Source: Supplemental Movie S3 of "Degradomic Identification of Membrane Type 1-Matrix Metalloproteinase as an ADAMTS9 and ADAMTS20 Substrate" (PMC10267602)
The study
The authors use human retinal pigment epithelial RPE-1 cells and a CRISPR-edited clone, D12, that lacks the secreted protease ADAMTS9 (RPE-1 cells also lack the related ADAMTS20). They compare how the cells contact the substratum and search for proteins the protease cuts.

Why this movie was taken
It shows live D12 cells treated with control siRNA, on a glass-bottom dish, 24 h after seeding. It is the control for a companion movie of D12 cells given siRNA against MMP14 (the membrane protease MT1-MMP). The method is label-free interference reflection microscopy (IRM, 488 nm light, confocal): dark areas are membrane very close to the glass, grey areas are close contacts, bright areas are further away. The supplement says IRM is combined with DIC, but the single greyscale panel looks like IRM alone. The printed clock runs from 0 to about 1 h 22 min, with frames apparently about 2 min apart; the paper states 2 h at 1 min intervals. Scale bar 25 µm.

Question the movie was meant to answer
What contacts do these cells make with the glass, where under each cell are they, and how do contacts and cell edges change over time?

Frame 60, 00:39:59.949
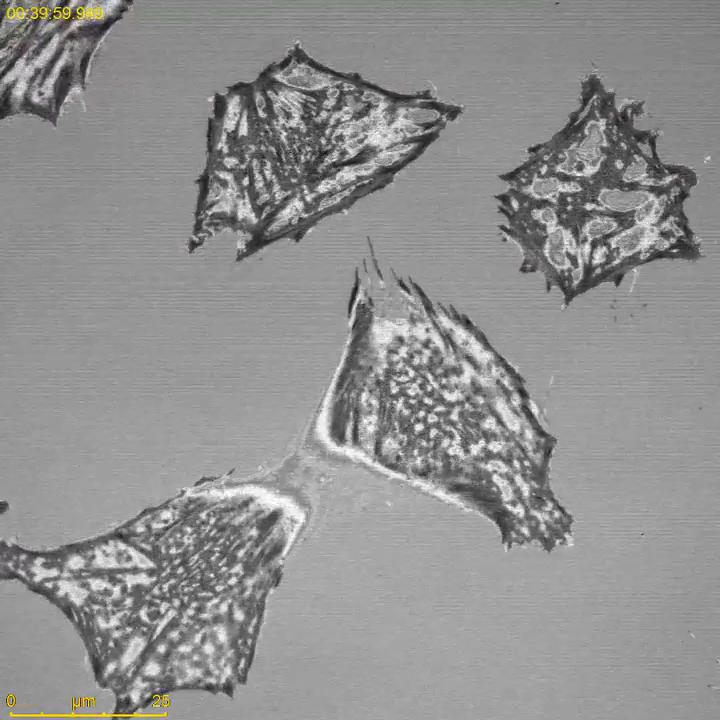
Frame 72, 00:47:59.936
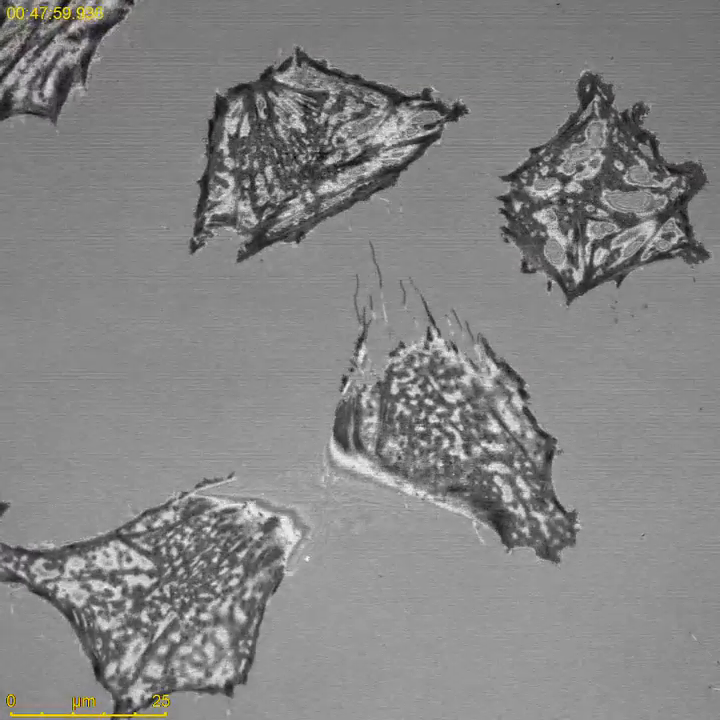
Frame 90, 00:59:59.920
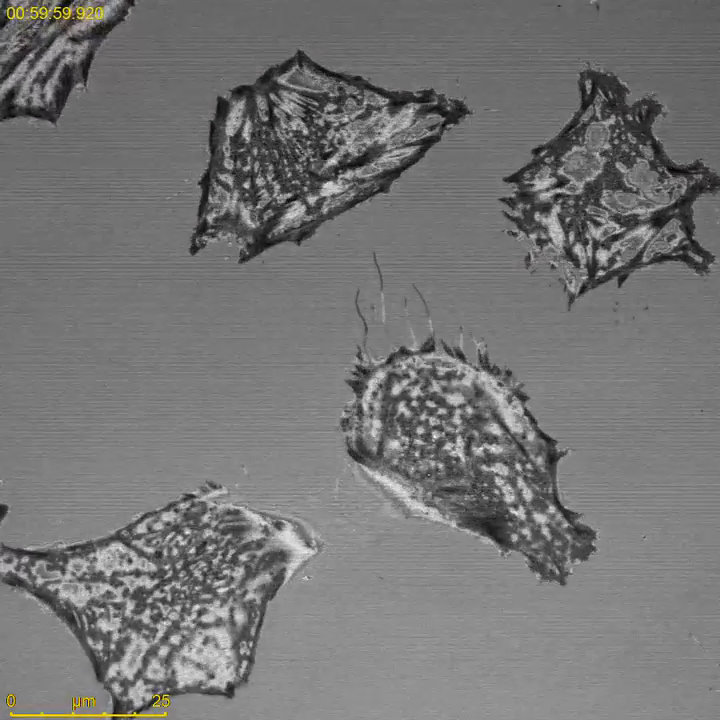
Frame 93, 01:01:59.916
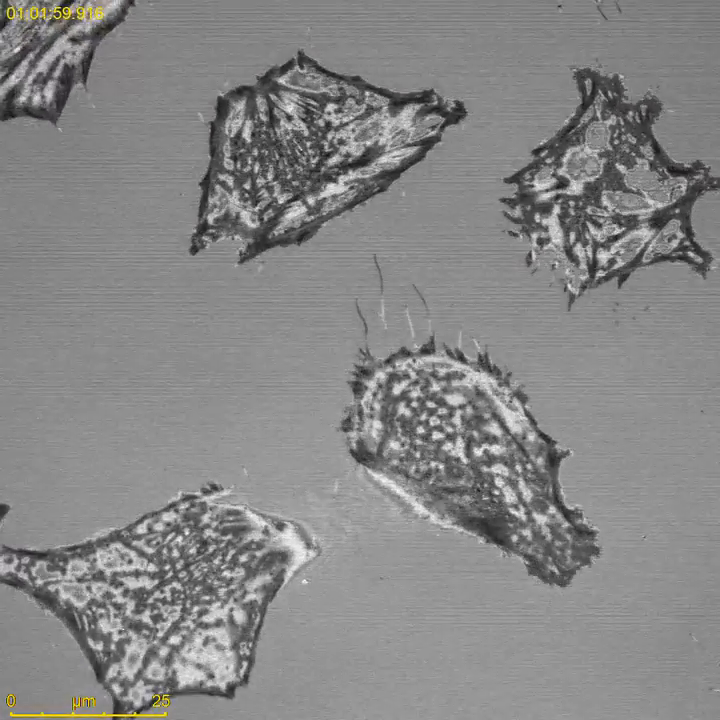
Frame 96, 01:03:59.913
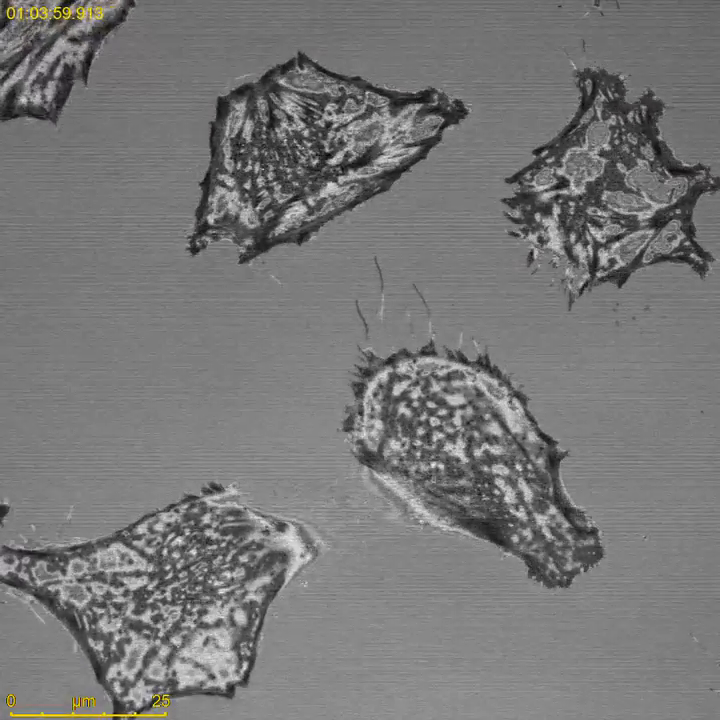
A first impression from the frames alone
Membrane lifts behind still-holding edge contacts minutes before each rear collapse. Seen: pale, wrinkled membrane gathers inside the margin from about 34-36 min and the margin is gone by 40 min. From about 1:06 a raised patch forms in the trailing corner, its centre turns grey, and the edge thins at 1:14-1:16 and withdraws by 1:18. Established: rear detachment is usually discussed in terms of adhesion disassembly and contractility at the edge. Inference: loss of inner close contact may move load onto the outermost adhesions, so release would run from inside outward and could be predicted from IRM minutes ahead. Only two events in one cell support this.

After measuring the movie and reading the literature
Raised undersides are common where cell edges withdraw
Where a stretch of cell edge withdraws, the membrane just inside it has usually already risen off the glass (16 of 23 sites in two movies), but it rose clearly before the rim let go at only 7 of the 23, and most raised stretches stayed in place for the next 20 minutes.

The tests that the causal claim needs, adhesion and traction imaging with and without contraction, cannot be run on these movies. Two that could be run, order and prediction, came out against it.

The first reader saw the underside of a cell lift inside the rear rim minutes before two collapses, and proposed that release runs from inside outward. The movie holds 41 distinct images at 2 min. The second collapse is as described: inner lift grows from 0.09 at 50 min to 0.78 at 72 while the rim stays mostly dark, then the rim fades and withdraws by 76-78 min. The first is weaker: wrinkled pale membrane appears at 34-38 min, but the band was half lifted at 20 min and deeper close contact outlasts the rim along one line. That suits slack membrane gathering during withdrawal.

The MMP14-depleted companion repeats the sequence at two places. Scoring every margin site, lift preceded release at 12 of 17 sites in the main movie and 4 of 6 in the companion, against 213 of 1262 and 48 of 401 windows at sites that never released. Lift separates releasing from stable points (AUC 0.86 and 0.96) and beats a rotation null in both movies. Focus drift is unlikely, since mean lift changes little.

The counts against are as important. Lift came before rim loss at 7 of 23 sites, the rim went first at 6 and 10 were tied. After first becoming lifted behind a dark rim, 2 of 13 and 0 of 14 sites released in the next 20 min. A third of never-releasing sites in the main movie lifted at some time (28 of 86; 16 of 82 in the companion). Seven of 23 releases had no such lift beforehand. Edge pallor alone does about as well as lift. The sites are few, neighbouring and dominated by one bridged cell pair.

So what is seen is an association: margins with little close contact behind a narrow rim withdraw more often. Cause and mechanism are untested, and nothing here speaks to cells beyond the D12 cells in these two movies.

The source paper describes trailing filaments and pixel-intensity bins (Figs 1, 7, 8; supplement) but I found nothing on this order. The nearest paper opened, PMC10787898, already shows membrane height rising near a retracting edge during trypsin detachment. What remains new is the spontaneous setting with non-releasing margins for comparison: modest interest.

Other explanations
1. Lift causes release by moving load to the outer adhesions, inside to outside (the reader's inference). For: E2 and two S4 places. Against: order 7/23; 2/13 and 0/14 episodes followed by release; E1 kymograph. The needed tests (traction, paxillin, ROCK inhibition) cannot be run here. About 0.08.
2. Lift is part of the retraction itself, slack membrane gathered as the edge is pulled in. For: E1 wrinkles; 10 tied sites. Against: at E2 and the S4 flank lift grows ~10-20 min while the rim barely moves. About 0.2; best account of E1.
3. Margin type alone: fronts dark, flanks pale. For: edge pallor does as well as lift. Against: AUC 0.90 and 0.92 on non-advancing dark edges, though on 11 and 6 release points. About 0.1.
4. Artefact (focus drift, exposure steps, repeated frames, fringe order). Normalisation, collapsing repeats and the steady mean lift argue against; grey centres remain ambiguous in height. About 0.02.

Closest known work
Nearest: PMC10787898 (opened): IRM of HeLa cells detaching in trypsin; kymographs show membrane height rising in a cluster close to the edge as it retracts, and fluctuations rising before lateral retraction. Left as new: spontaneous local withdrawal, in RPE-1 D12 cells, compared with margins that do not withdraw.
PMC11217342 (opened): local myosin and traction rise before an adhesion slides and disassembles; no membrane height.
PMC12632835 (opened): retracting edges have patchy adhesion, leading edges homogeneous; no timing before release.
PMC2684528, PMC8921176: abstracts only, rear adhesion loss. Older trailing-edge IRM papers were not reachable, so earlier description cannot be excluded.

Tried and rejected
Rejected: fixed inside-to-out order (7 of 23; E1 kymograph); lift as predictor (2/13, 0/14); my first draft's 'more than tenfold' (not true for lifted-with-dark-edge points in S4, 1.1% vs 0.3% base) and 'irrespective of MMP14' (one movie each). Focus drift, exposure steps and repeated frames. Chance spatial overlap: rotation null. Front-versus-flank confound: reduced, not removed. The a check line labelled 'right margin (no release)' withdraws late and is not a control. Limits: thresholds set by hand and not blind; sites in the lab frame; neighbouring sites and points not independent; one bridged pair dominates S3 (30 of 48 release bins in one of its cells). Cannot be run: adhesion or traction imaging, ROCK inhibition, parental 24 h movie, blind scoring.

